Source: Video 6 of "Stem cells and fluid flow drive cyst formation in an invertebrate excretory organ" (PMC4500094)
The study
The authors use the freshwater flatworm Schmidtea mediterranea to study its excretory tubules and compare them with the vertebrate kidney. They knock down genes by feeding double-stranded RNA (RNAi), including homologues of human cilia-disease genes, and examine cilia, tubules and cell proliferation.

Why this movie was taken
It is the Control(RNAi) reference for two companion movies of animals with knockdown of homologues of human primary ciliary dyskinesia genes. A live worm is immobilised on a glass-bottom dish with a microfluidic device, and the cilia along the lateral body edge of the head region are filmed. Imaging is label-free DIC (greyscale, no fluorescent marker) with a 63x objective. Single panel, no printed labels, clock or scale bar. The methods give acquisition at 250 frames per second (3.97 ms exposure); the file has 101 frames, but whether each is one consecutive camera frame, and the playback rate, are not stated. The pixel size is not given.

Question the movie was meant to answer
What motion, if any, do the cilia along the head edge of a control animal show, and with what pattern and speed?

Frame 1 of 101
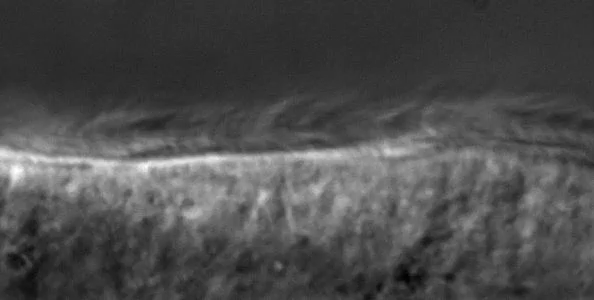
The animal's edge is lined by epidermal cells bearing motile cilia, which stand out from the refractile apical surface as a pale fringe in the surrounding fluid. In planarians generally, multiciliated cells, densest on the ventral side, drive gliding over secreted mucus. Dynein motors slide the microtubule doublets of each axoneme past one another, and this sliding is converted into bending. Neighbouring cilia, coupled largely through the fluid, can beat slightly out of step and so produce metachronal waves. Beneath the surface, the granular tissue includes elongated bodies roughly perpendicular to the edge, possibly rhabdites or gland-cell necks, though DIC alone cannot identify them.

This control worm received no ciliary-gene knockdown, so it sets the normal beat against which loss of primary ciliary dyskinesia gene homologues can be judged. These surface cilia serve as an accessible readout; the excretory tubules are not in view.

The fringe is present and well populated along the edge. Its cilia are not uniformly upright: slanted, curved tufts recur at intervals, separated by darker gaps, with many leaning the same way. This arrangement suits neighbouring groups caught at different phases of a beat, but a still image cannot exclude passively bent cilia. Beating, wave direction and frequency must come from later frames.

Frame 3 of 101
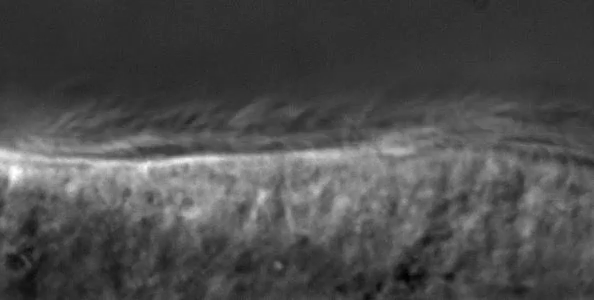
The cilia are actively beating. Over two frame steps the slanted tufts are redrawn along the edge, while the apical surface and the granules beneath it stay in register, so bending cilia explain the change better than body movement does. This weakens the passive-bending alternative left open earlier.

One prominent tuft shifts a short way along the epidermis, opposite to the lean of its tips, and a broad dark gap farther along that way fills with finer slanted tufts. That fits a bend phase passing from one cilium group to the next, as in a metachronal wave, but two steps cannot establish its direction.

Closer to the cell surface, a streak nearly parallel to the epidermis sharpens above a dark slit. These are possibly cilia folded low in a recovery stroke, which in other ciliated epithelia reduces backward drag on the fluid. If the frames are consecutive at 250 per second, this took about 8 ms, probably only part of one beat.

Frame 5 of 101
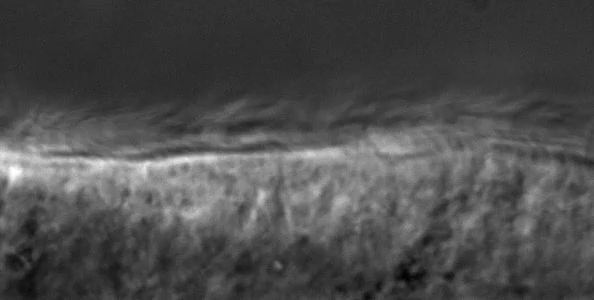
The cilia keep beating, with neighbouring groups passing through different bend phases. The prominent tuft re-forms a little farther along the epidermis, again opposite to the lean of its tips, and lies flatter. The fringe passes through a more blurred, less distinct arrangement on the way. A repeated shift in one direction strengthens the case for a travelling bend phase, but because the tufts look alike and are closely spaced, a different tuft taking its place is not excluded.

Nearer the surface, the low streak noted earlier fades while another brightens farther along the edge, and the dark slit beneath becomes longer and more continuous. Different cilia are probably now folded low, consistent with recovery strokes staggered between groups. DIC shading and cilia crossing the focal plane could contribute.

The apical border and granules hold position, so axonemal bending still explains the motion. No complete beat can be identified yet, so frequency remains open.

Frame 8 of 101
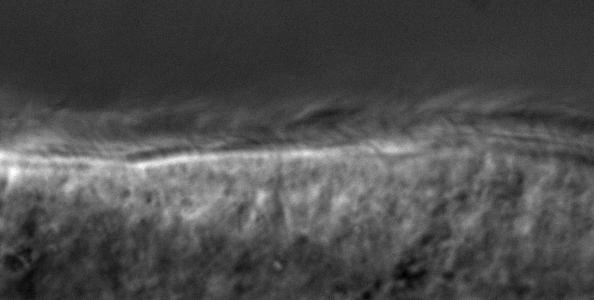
Bend phases are now travelling along the epidermis as successive groups of cilia take their turn in the beat. The prominent tuft slides on in the same direction, opposite to the lean of its tips, and fades. A second tuft rises behind it, extends farthest into the fluid, then tips over and flattens while its crest moves the same way. Two crests advancing together strengthen the case for a metachronal wave, and the current prominent tuft is a successor to the earlier one.

If the rise and flattening mark an effective stroke toward the lean, the wave runs against it (antiplectic), a pattern that in other ciliated epithelia limits interference between neighbours. The stroke direction remains a guess.

Nearer the surface, the low streaks also migrate that way and weaken, so probably different cilia are now folded in recovery. The underlying tissue stays in place. Each frame carries a crest only a fraction of the spacing between tufts, so no full cycle has been seen.

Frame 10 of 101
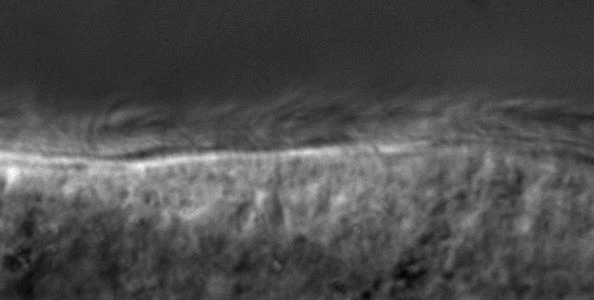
The cilia are bending along their length rather than swinging as stiff rods. By this frame two neighbouring groups form hooked bundles, with their lower shafts bowed opposite to the lean and their tips still trailing toward it. This shape suits a recovery stroke, in which the bend made by dynein-driven sliding travels from base to tip and draws the cilium back. If so, the effective stroke points toward the lean, which modestly supports the antiplectic reading, but following single cilia would be needed to settle it.

The tuft that was prominent flattens and loses definition, then gives way to the broader hooked bundle slightly farther along in the established wave direction. A similar hook takes shape one tuft-spacing ahead, so separate groups reach matching phases together, as expected of a metachronal wave. Near the surface, low streaks fade and the dark slits shift and shorten, probably as folded cilia lift. The tissue beneath stays put, and no complete beat can yet be timed.

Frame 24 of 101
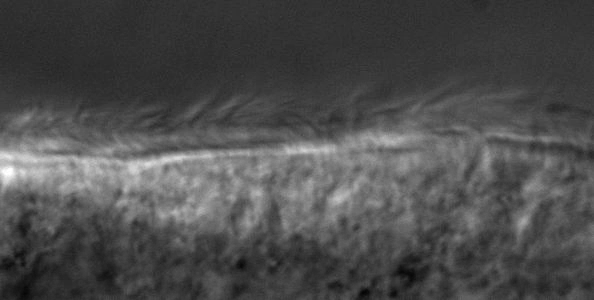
The cilia are beating cyclically, and a repeat can now be recognised. Close to one patch of epidermis, low streaks over a dark slit persist for several frames, a bright streak then lifts obliquely, a tall hooked bundle appears within a step or two, and finer slanted shafts replace it as the slit and streak return. This order fits cilia folding low, then unrolling through recovery, though single cilia cannot be followed.

The fringe returns to its closest earlier arrangement after 9–10 frames. If the frames are consecutive at 250 per second, that is roughly 26–27 Hz, so this interval spans about one and a half beats.

The fringe remains dense with the same lean, as sustained dynein activity would produce. Its tufts are now finer and more closely spaced, so some are probably sub-bundles rather than whole wave crests, and spacing between tufts is an unreliable measure of metachronal wavelength. The tissue beneath creeps outward and along the edge, opposite to the lean, by less than a tenth of the fringe's depth. Its elongated bodies also lose definition, so the body is probably shifting slightly in depth too. This drift is far slower than the beat and cannot account for it.

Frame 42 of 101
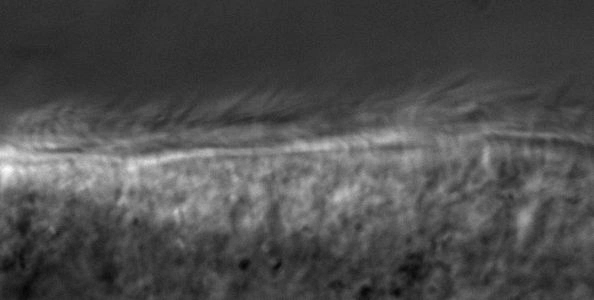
The cilia keep beating at a steady rhythm, with neighbouring groups at staggered phases. In the patch timed earlier, the low streak and dark slit return to nearly the same place after 9–10 frames, giving about 27 Hz if frames are consecutive. The current state, about two such periods after the previous one, also resembles it, as expected of sustained dynein-driven cycling.

Within the last cycle, the low phase passes along the epidermis opposite to the lean of the tips. The slit darkens farther along the edge as the first patch's streak lifts and disperses, then extends back toward that patch, while slanted tufts reappear above it. The dark gap beneath the hooked tips also slides that way frame by frame. This strengthens the case for a metachronal wave, probably coupled through the fluid. The outer fringe is briefly faint around the lift, possibly because cilia sweep fastest or leave focus then, so the effective-stroke direction and the antiplectic reading remain unproven.

The fringe stays dense, and the epidermis only creeps slightly farther outward.

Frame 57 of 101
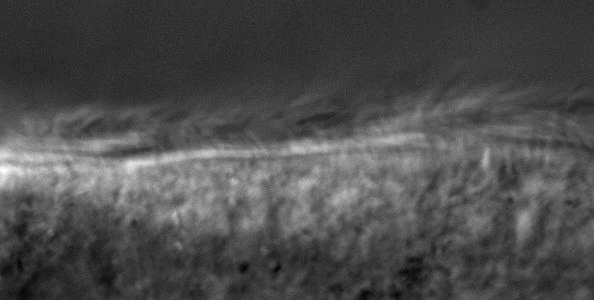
The cilia keep up the same fast beat, and this stretch covers only about one and a half cycles. Fine cilia bundles hook over a dark gap, which then slides along the epidermis opposite to the lean of the tips over several frames. A similar gap and tuft return to nearly the same stretch after 9–10 frames, or about 27 Hz if frames are consecutive. Because one gap can be followed between neighbouring groups, it strengthens the case for a metachronal wave.

Midway, the pale low layer disperses and leaves a clear space beside the apical surface, probably as folded cilia lift away, though they may leave focus. Thin shafts then cross this space tilted opposite to the trailing tips. That is the reversed lower bend expected when an axonemal bend moves from base to tip during recovery, so it modestly favours an antiplectic wave, but the effective stroke is still not resolved.

The difference in the fringe from the previous state reflects beat phase: its density and lean are unchanged. The epidermis beneath has stopped creeping outward and begun a slow retreat inward, while the beat carries on at the same rate.

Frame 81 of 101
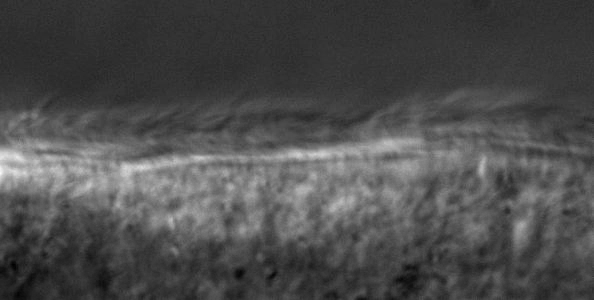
The control epidermis sustains the same fast ciliary beat for roughly another two and a half cycles, with no loss of fringe density or change in lean, so dynein-driven bending shows no sign of flagging. In the latest cycle, over the central epidermis, a clear space beside the apical surface persists for about four frames, a pale layer then fills it within two steps, and the layer thins more gradually as slanted bundles and the surface band re-form. The abrupt filling may mark cilia swept down at the end of an effective stroke, with a slower recovery after it. However, the filling one cycle earlier was more gradual, and cilia crossing the focal plane could also contribute.

A dark gap beneath the hooked tips again moves opposite to their lean, supporting a metachronal wave. The near-match after 9–10 frames keeps the estimate near 27 Hz if frames are consecutive.

Granules and edge together have shifted inward by up to about a sixth of the fringe's depth, farther at the end toward which the tips point. This is probably a small body movement or settling, too slow to explain the beating.

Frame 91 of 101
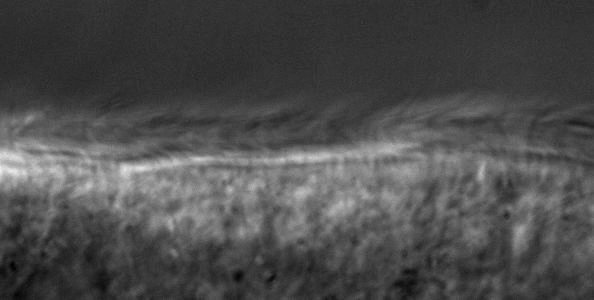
The control epidermis is unchanged in state: its cilia remain dense, keep the same lean and run through little more than one further beat, so this stretch tests repeatability. The asymmetry noted in the last cycle recurs over the central epidermis. Cilia beside the apical surface leave a clear space for about three to four frames, a pale layer refills it within about two, and that layer then thins as hooked bundles re-form. Its return after 9–10 frames again gives about 27 Hz if frames are consecutive.

The refilling is not simultaneous. It starts on the side toward which the tips point and spreads the other way, while the dark gap ahead of it moves in the same direction and another low patch lies beyond. Two low patches at once suggest neighbouring crests of one metachronal wave, with a wavelength spanning many fine tufts. The fast filling could mark the end of the effective stroke, but focus changes could contribute, so the antiplectic reading stays provisional. The tissue continues its slow inward retreat.

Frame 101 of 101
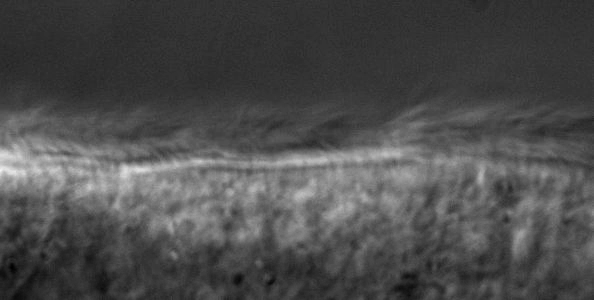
The control cilia complete about one more beat, ending the movie as active and densely arrayed as they began. Above the central epidermis, a clear space lies beside the apical surface at first. A pale low layer fills it over about four frames, probably as cilia fold down, and then thins at a similar pace. The abrupt filling of the two previous cycles is therefore not repeated, which weakens it as a marker of a fast effective stroke. By the end the clear space and its overhanging hooked bundles are nearly back where they were 9–10 frames earlier, or about 27 Hz if frames are consecutive.

Clearing, like filling, is staggered: the space opens first toward the side the tips point to, while low cilia persist on the other side. That is expected of a metachronal wave running against the lean. Short shafts tilted opposite to the trailing tips reappear at the margin of the clear space, consistent with recovery-stroke unrolling, but the antiplectic reading remains unproven.

At this rate, the whole recording spans roughly 10–11 beats in 0.4 s. It gives a rapid, sustained and coordinated baseline for the knockdowns, although effects on fluid flow or gliding were not measured here.

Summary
The head-edge epidermis of this control planarian bears dense motile cilia. Dynein-driven sliding of their microtubule doublets bends them rhythmically, which in planarians generally propels gliding (PMC4799839 describes ventral epidermal cilia beating within secreted mucus). From frames 1–10 (first ~36 ms, if frames are consecutive at 250 per second), slanted tufts are redrawn and form hooked bundles, as expected of bends travelling along flexible cilia. Neighbouring groups are staggered, so dark gaps and low patches pass along the epidermis opposite to the lean of the tips, consistent with metachronal waves probably coupled through the fluid.

From about frame 24 (~0.09 s) a repeat is recognisable. Low cilia lift, a clear space opens beside the apical surface, a pale layer refills it, and hooked bundles re-form every 9–10 frames. This near-surface pulse recurs to the end (0.40 s), 10–11 beats in all, with no loss of fringe and no drift in rate. Meanwhile the body edge moves slowly outward until about frame 41 (~0.16 s), then inward past its starting position.

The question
The control cilia beat rapidly, continuously and in coordination. The mean period of about 9.4 frames gives 26–27 Hz, if frames are consecutive at 250 per second, and is the same early and late and along the whole filmed edge. Frames 1–10 show bending and travelling tufts, frames 24–57 the repeat and the moving gaps, and frames 81–101 the staggered clearing and refilling. Most of the periodic signal in the fringe (about 85%) travels against the lean, with a wavelength of roughly a third to two-thirds of the filmed edge.

The answer is partial. Motion, rhythm and phase-staggered coordination are clear, and wave travel against the lean is well supported. Absolute frequency depends on the unstated frame sampling, and speed in micrometres per second cannot be given without a pixel size. Effective-stroke direction is unresolved, and this movie alone cannot show a knockdown effect.

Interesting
1. In two successive cycles (frames 73–91), cilia over the central epidermis leave the surface zone clear for three to four frames, refill it within about two, then thin more slowly. This could reflect a fast effective and slower recovery stroke, with an antiplectic wave. Confidence is low: the last cycle, the first half of the movie and neighbouring patches do not share the asymmetry, and cilia cross the focal plane. Tracking sparsely labelled cilia and fluid beads at higher frame rates would test it.

2. The edge and underlying granules bulge outward and retreat over the movie, also sliding a little along the edge, while the cilia keep their rhythm. Body-wall muscle could be contracting, independently of ciliary control; passive settling in the device is an alternative. The movement is certain, its cause a guess. Imaging with and without a muscle relaxant would help.

3. Next to the surface, a central stretch of cilia pulses almost in step, while the stretch beside it and the outer fringe show a phase that advances steadily against the lean. Cilia of the same or adjoining cells might be locked more tightly than distant ones, or cilia at several depths might be blended in one view. Confidence is low with one animal. Filming with cell borders labelled, at several focal depths, would decide.

